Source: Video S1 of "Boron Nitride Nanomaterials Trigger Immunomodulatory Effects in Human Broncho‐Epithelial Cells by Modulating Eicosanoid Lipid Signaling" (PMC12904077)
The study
The authors repeatedly expose air-liquid interface cultures of primary human bronchial epithelial cells (MucilAir, from healthy or asthmatic donors, grown on transwell membranes) to boron nitride nanosheets or nanotubes, and test the effects on the cells, their lipids and immune signalling.

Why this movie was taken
It is part of the basic description of the culture model, which is pseudostratified and contains basal, ciliated and mucus-producing goblet cells. The view is a single greyscale panel with black bands above and below. It appears to be unstained transmitted-light imaging of the culture surface; no fluorescent marker is mentioned. Donor, health status and treatment are not stated; it is probably an unexposed culture. The file has 77 frames. Frame interval, duration and scale are not given, and no clock or scale bar is visible in the frames shown.

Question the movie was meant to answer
What, if anything, changes or moves at the surface of the living culture, where in the field, and with what pattern over time?

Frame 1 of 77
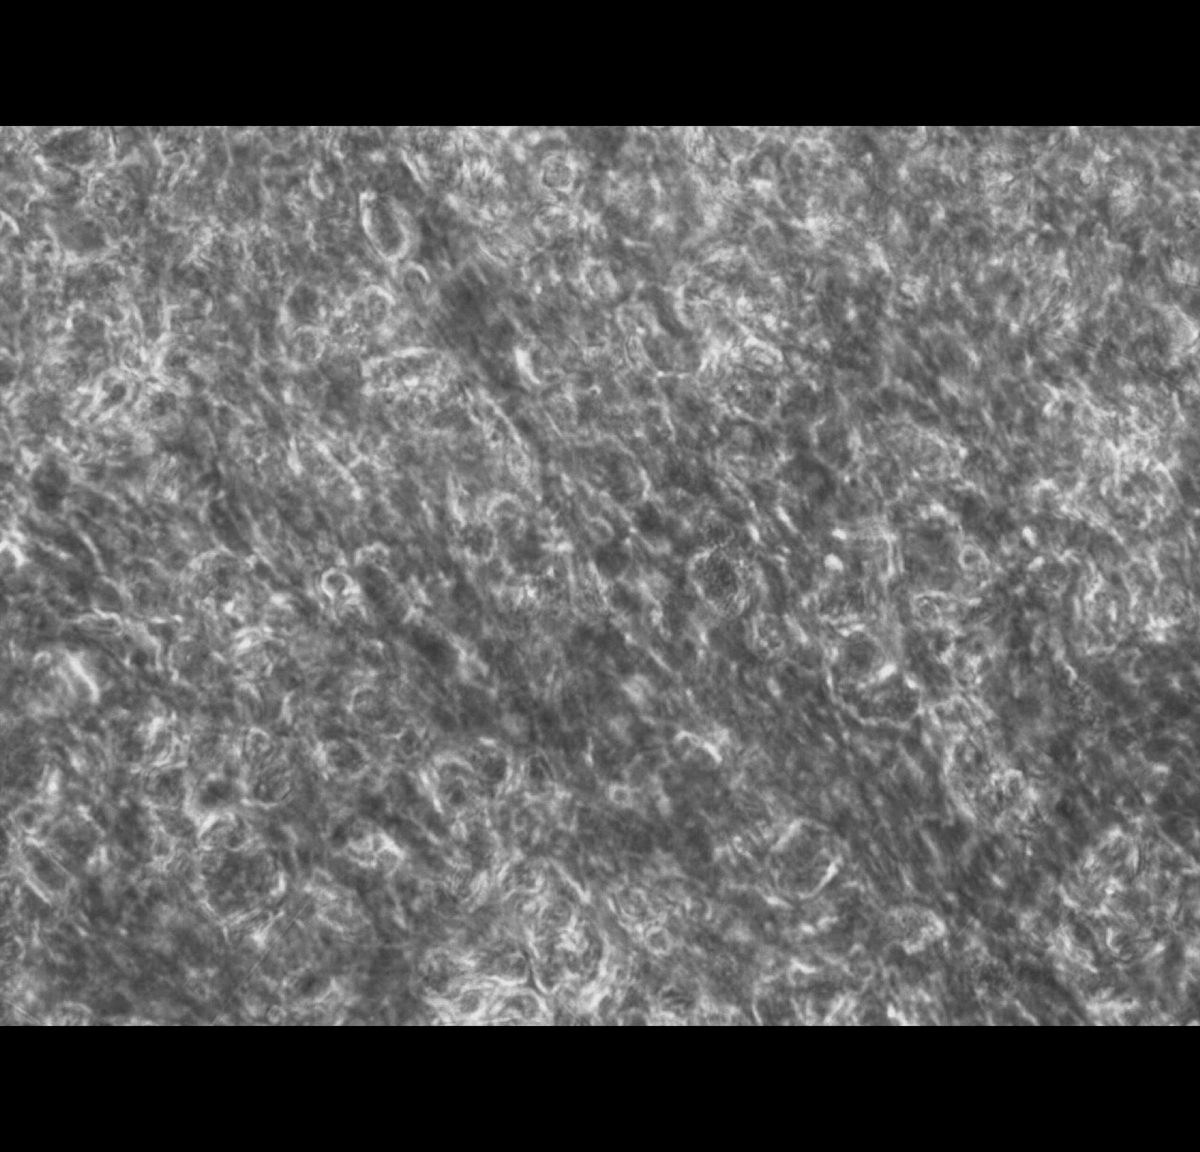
This is a reconstructed human airway lining. Basal progenitor cells sit on the membrane and replace the goblet cells, which secrete mucins, and the ciliated cells, which move that mucus. In airway epithelium generally, each ciliated cell carries a couple of hundred motile cilia. Dynein motors powered by ATP slide the microtubules of each axoneme, so the cilium bends several times a second in a thin liquid layer kept hydrated by ion transport. Coordinated strokes carry mucus and trapped particles away, which is the first defence that inhaled nanomaterials would meet. The movie asks whether this surface is active, and where.

Here the epithelium looks confluent: refractive texture, the only contrast without a label, fills the field with no bare membrane. Rounded outlines are probably swollen or domed cell apices, goblet cells or trapped mucus and shed cells; shape alone cannot decide. A fine oblique grain through the middle of the field could come from ciliary tufts, mucus strands or aligned cells. Light crosses the whole multilayered tissue and membrane, so structures at several depths overlap. A single frame cannot show beating; cilia should reveal themselves as rapid local flicker around cells that stay in place, whereas transported mucus would carry debris across them.

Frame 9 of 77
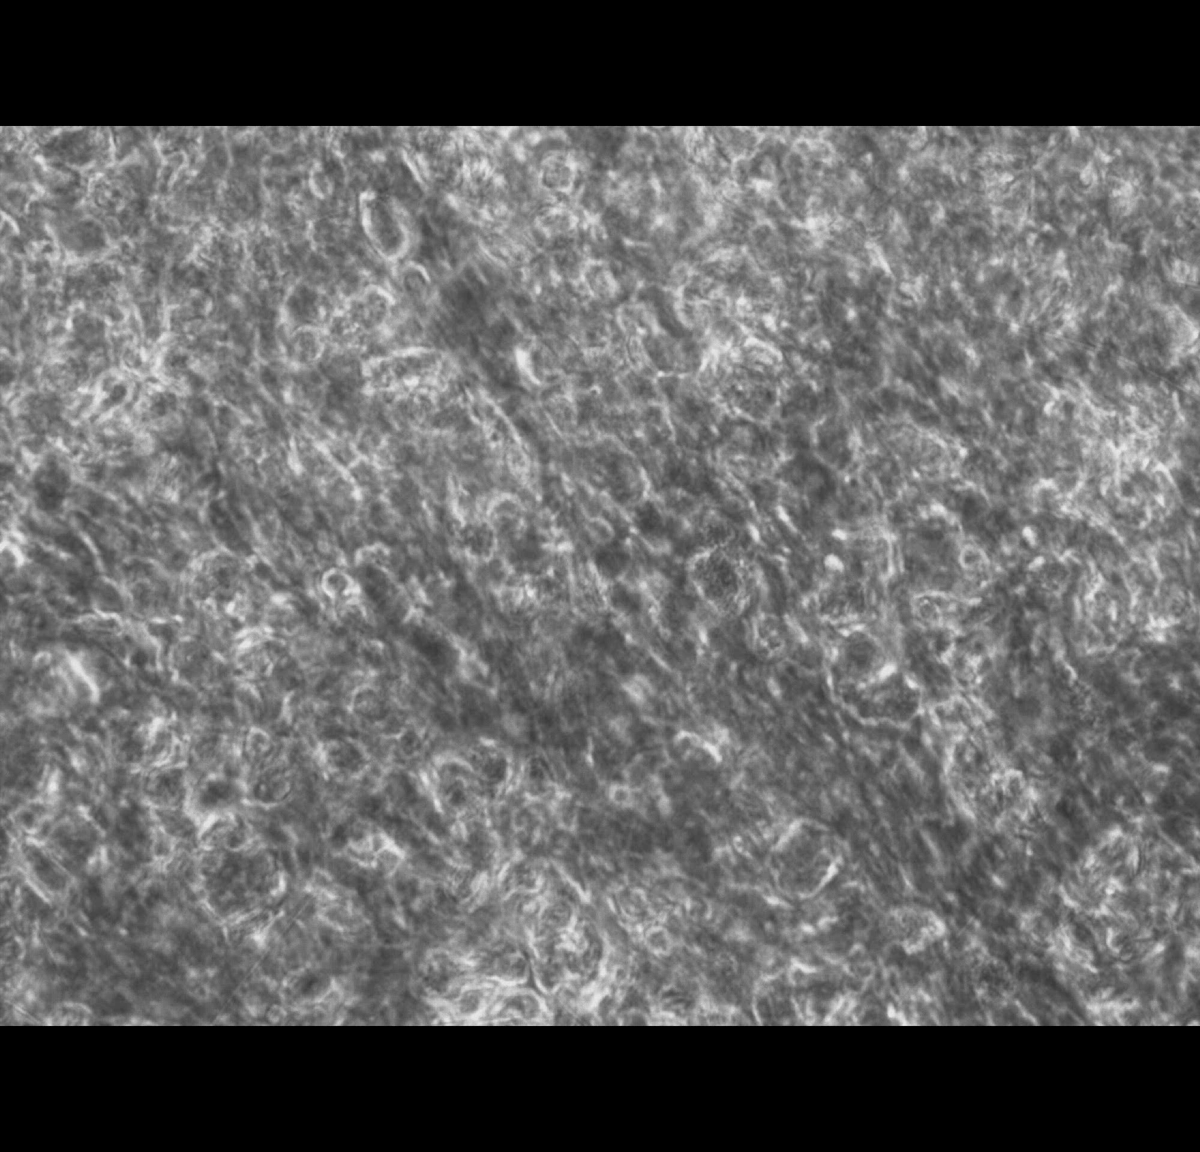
Ciliated cells are beating in place at several separate sites in this epithelium, while the cells beneath hold still. Beside the fan of fine lines near one edge of the field, a small bright tip sharpens at frame 5, and a short streak next to it brightens at frames 2 and 7–8, as though one tuft swung between two positions. In the middle of the culture, along the oblique grain, compact bright bodies jump and return every three frames (3, 6 and 9). Each returns to its starting point, as expected of cilia held by basal bodies at the cell apex, or of mucus and debris tethered to them. The lines of the fan itself barely change.

The two sites keep different rhythms, so shaking of the whole culture cannot explain both. The rounded outlines and the refractile bodies below the fan stay fixed, and no debris is carried across the cells, so these strokes produce no visible transport yet. At least part of the grain is active, which weakens the idea that it is only static mucus or aligned cells. Without a frame interval the rhythms cannot be given in hertz.

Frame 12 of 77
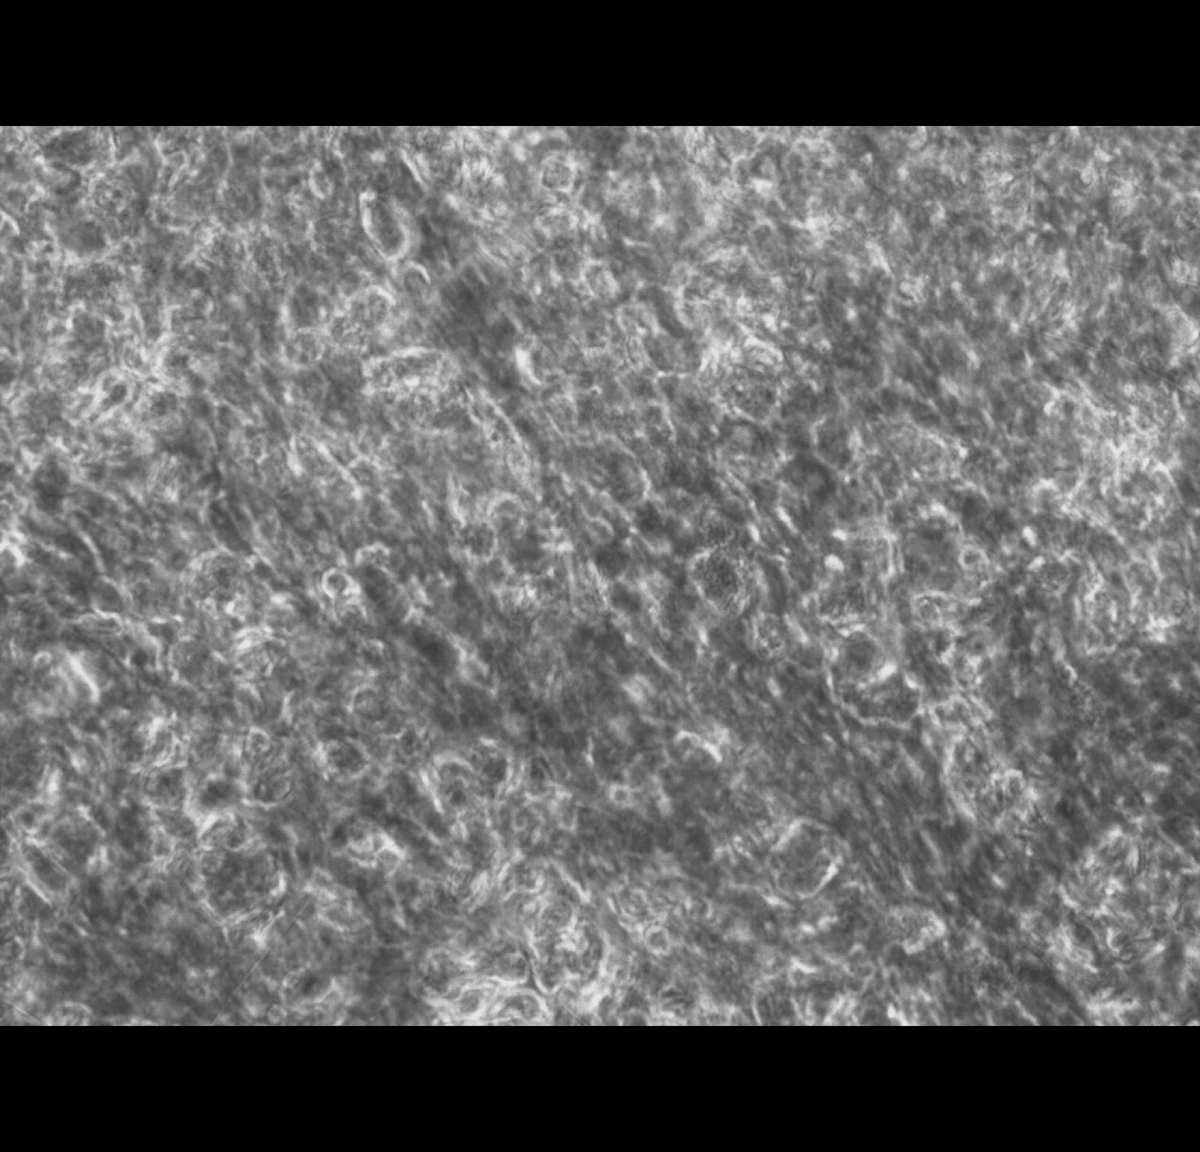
The ciliated cells in the middle of the culture complete one beat in this short interval: the bright bodies on the oblique grain take the same form at frame 12 as at frame 9, having moved away and back in between. Beside the fan, the slower tuft is at a different point of its cycle. Its bright tip is sharpest at frame 10, five frames after the last time, and by frame 12 the neighbouring streak has brightened instead. Such alternation at a fixed site is what a cilium bending to and fro about its anchored base should give, whereas a drifting mucus strand should have moved on.

Cilia are the likeliest motor, although no ciliary marker shows them, and the bodies that move may be ciliary tips or material stuck to them. The compact refractile bodies below the fan do not rock, so they probably lie out of reach of the strokes, below the ciliary layer or in unmoving mucus. Nothing is transported.

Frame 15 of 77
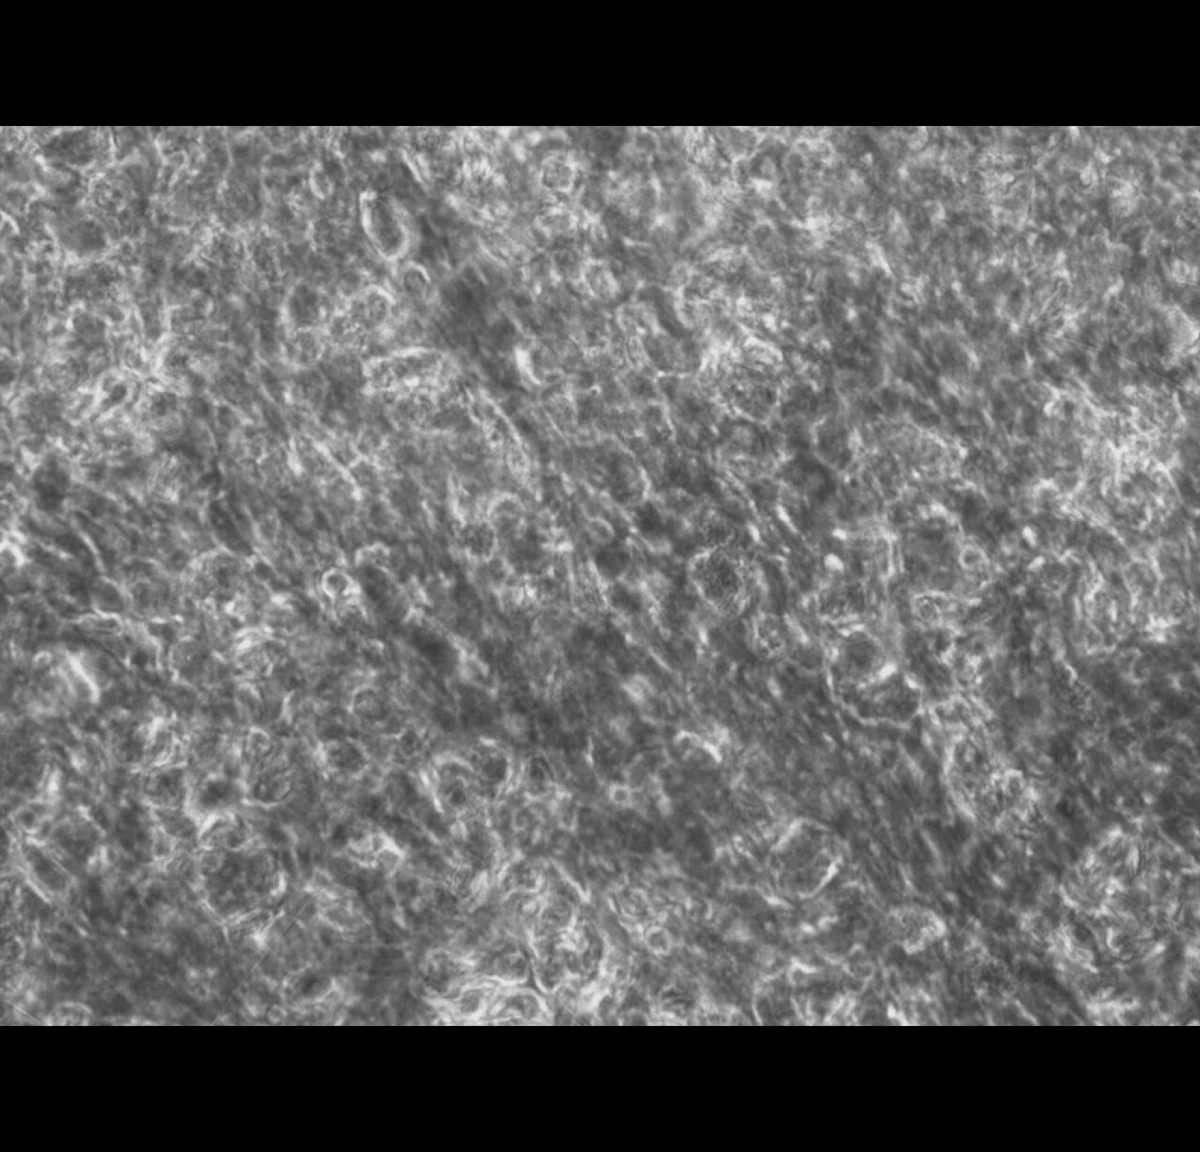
The cilia keep a steady beat. The bodies in the middle of the culture complete another three-frame cycle, from frame 12 to frame 15, and the bright tip beside the fan sharpens again at about frame 15, five frames after its last appearance. A movement that repeats at a fixed interval and place points to the self-sustained cycle of dynein-driven bending in the axoneme; sensor noise or stray jostling would not keep time.

Between the fan and the grain, a broad patch wider than several of the rounded outlines flickers at almost three frames per cycle, and another beyond the grain takes about four. Activity is therefore distributed across the culture, as expected where ciliated and goblet cells are intermixed. Quiet areas between the patches may hold secretory cells, or cilia out of focus in this thick tissue. Nothing is carried across the field.

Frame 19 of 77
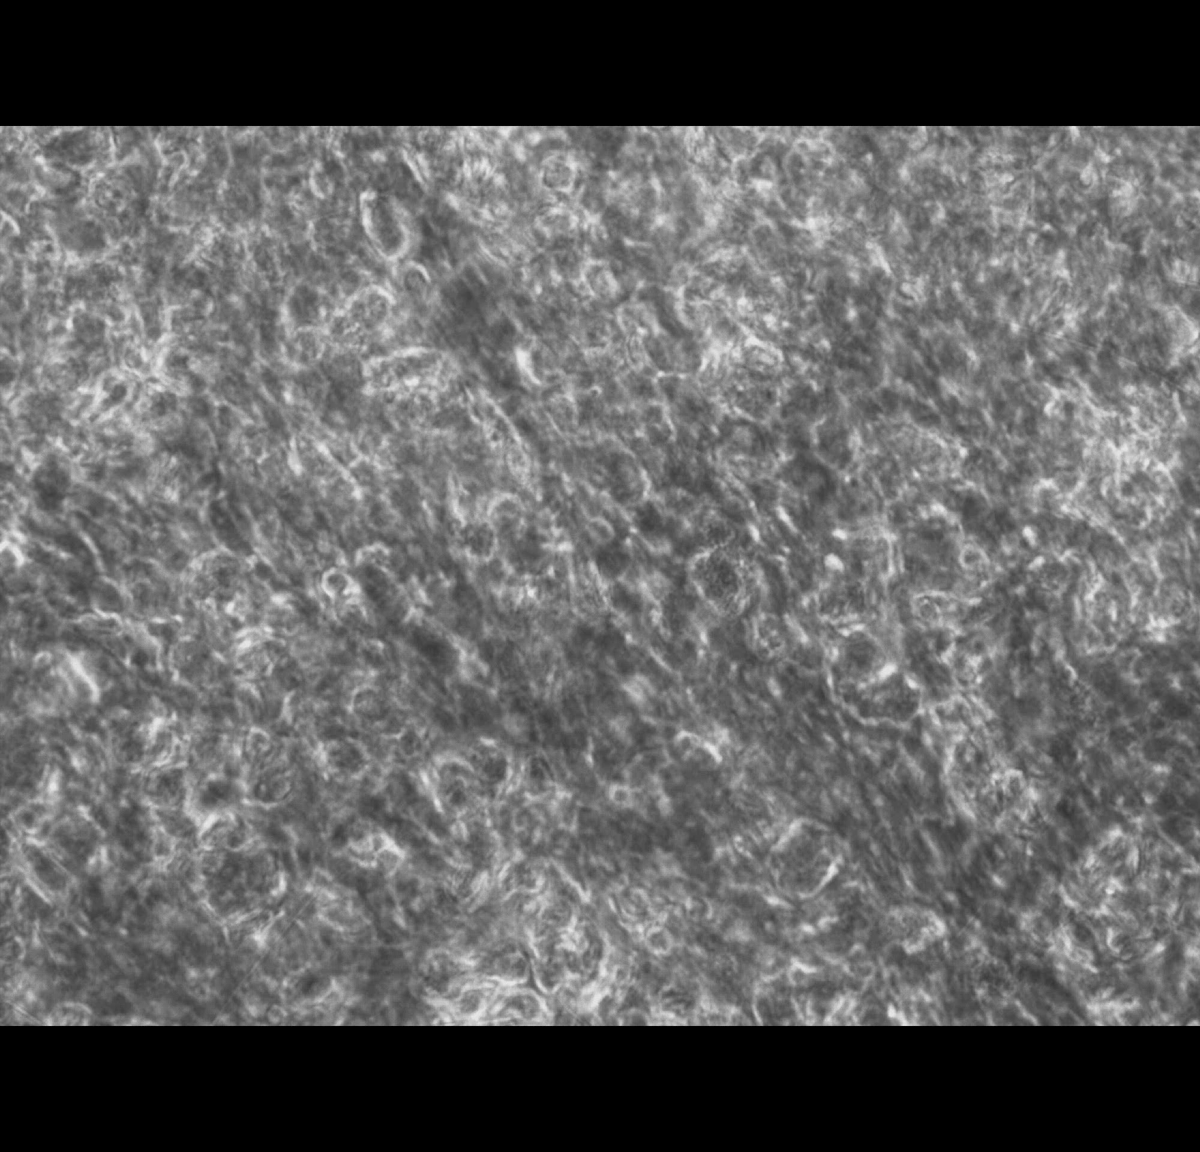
Neighbouring groups of ciliated cells beat at their own rates. The bodies in the middle of the culture complete a cycle from frame 15 to frame 18, while the tuft beside the fan, which shares neither that rhythm nor its timing, swings away from its frame-15 position and has not yet returned by frame 19. In another human bronchial culture study, cilia on one cell shared a frequency (PMC5799192), so the patches seen here probably reflect local sets of ciliated cells that share a rate, separated from other sets by secretory or quiet cells.

The surrounding cells keep their outlines and neighbours, and none rounds up, bulges or detaches. This fits a mature barrier held together by junctions, although rearrangement or shedding may simply be too slow to appear in so few frames. The refractile bodies also stay fixed, so the beating still moves no visible mucus.

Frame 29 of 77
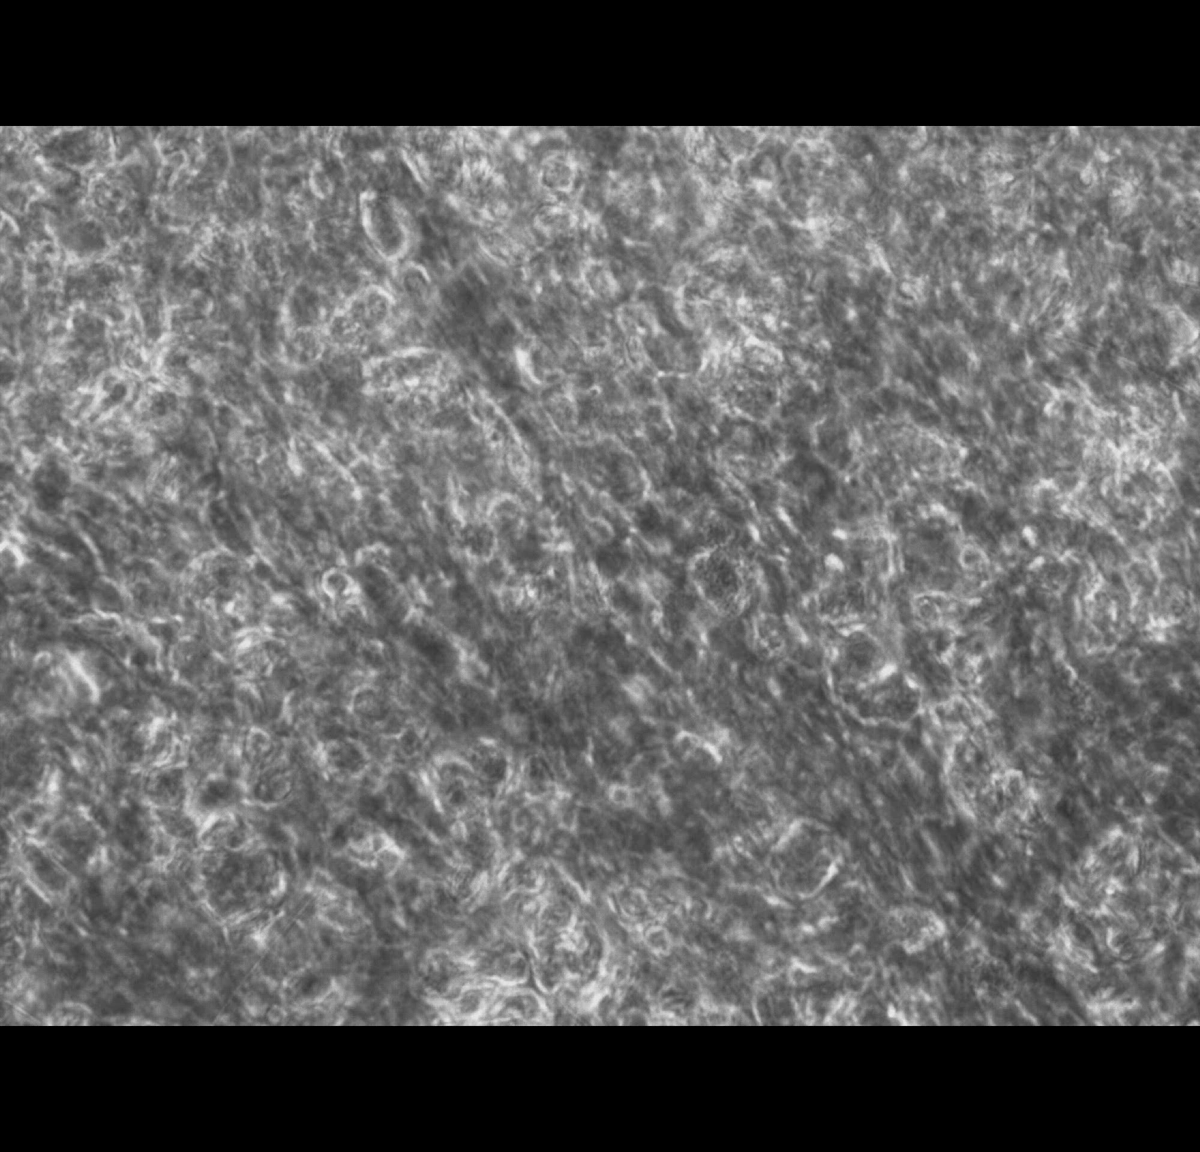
Ciliary beating continues through this longer interval at rates that differ several-fold between sites. The tip beside the fan is sharpest at frames 21 and 26, one cycle in about five frames; the bodies in the middle return at frames 21, 24 and 27. On the oblique grain close to those bodies, a slower site goes through a single cycle: a bright spot with two faint strands below it opens, closes together at about frames 25–26, and opens again. Cilia leaning into each other, or a mucus thread pulled by them, could give this form.

The apparent rates need not be the true ones. Untreated MucilAir cultures elsewhere averaged 15–28 beats per second (PMC9962067); a camera running near ordinary video rate would sample such beats too seldom and show them as slower cycles, so the slowest sites may be the most misleading. The contrast between sites remains real, because all were sampled together. The cell layer itself stays still, and nothing is carried past it.

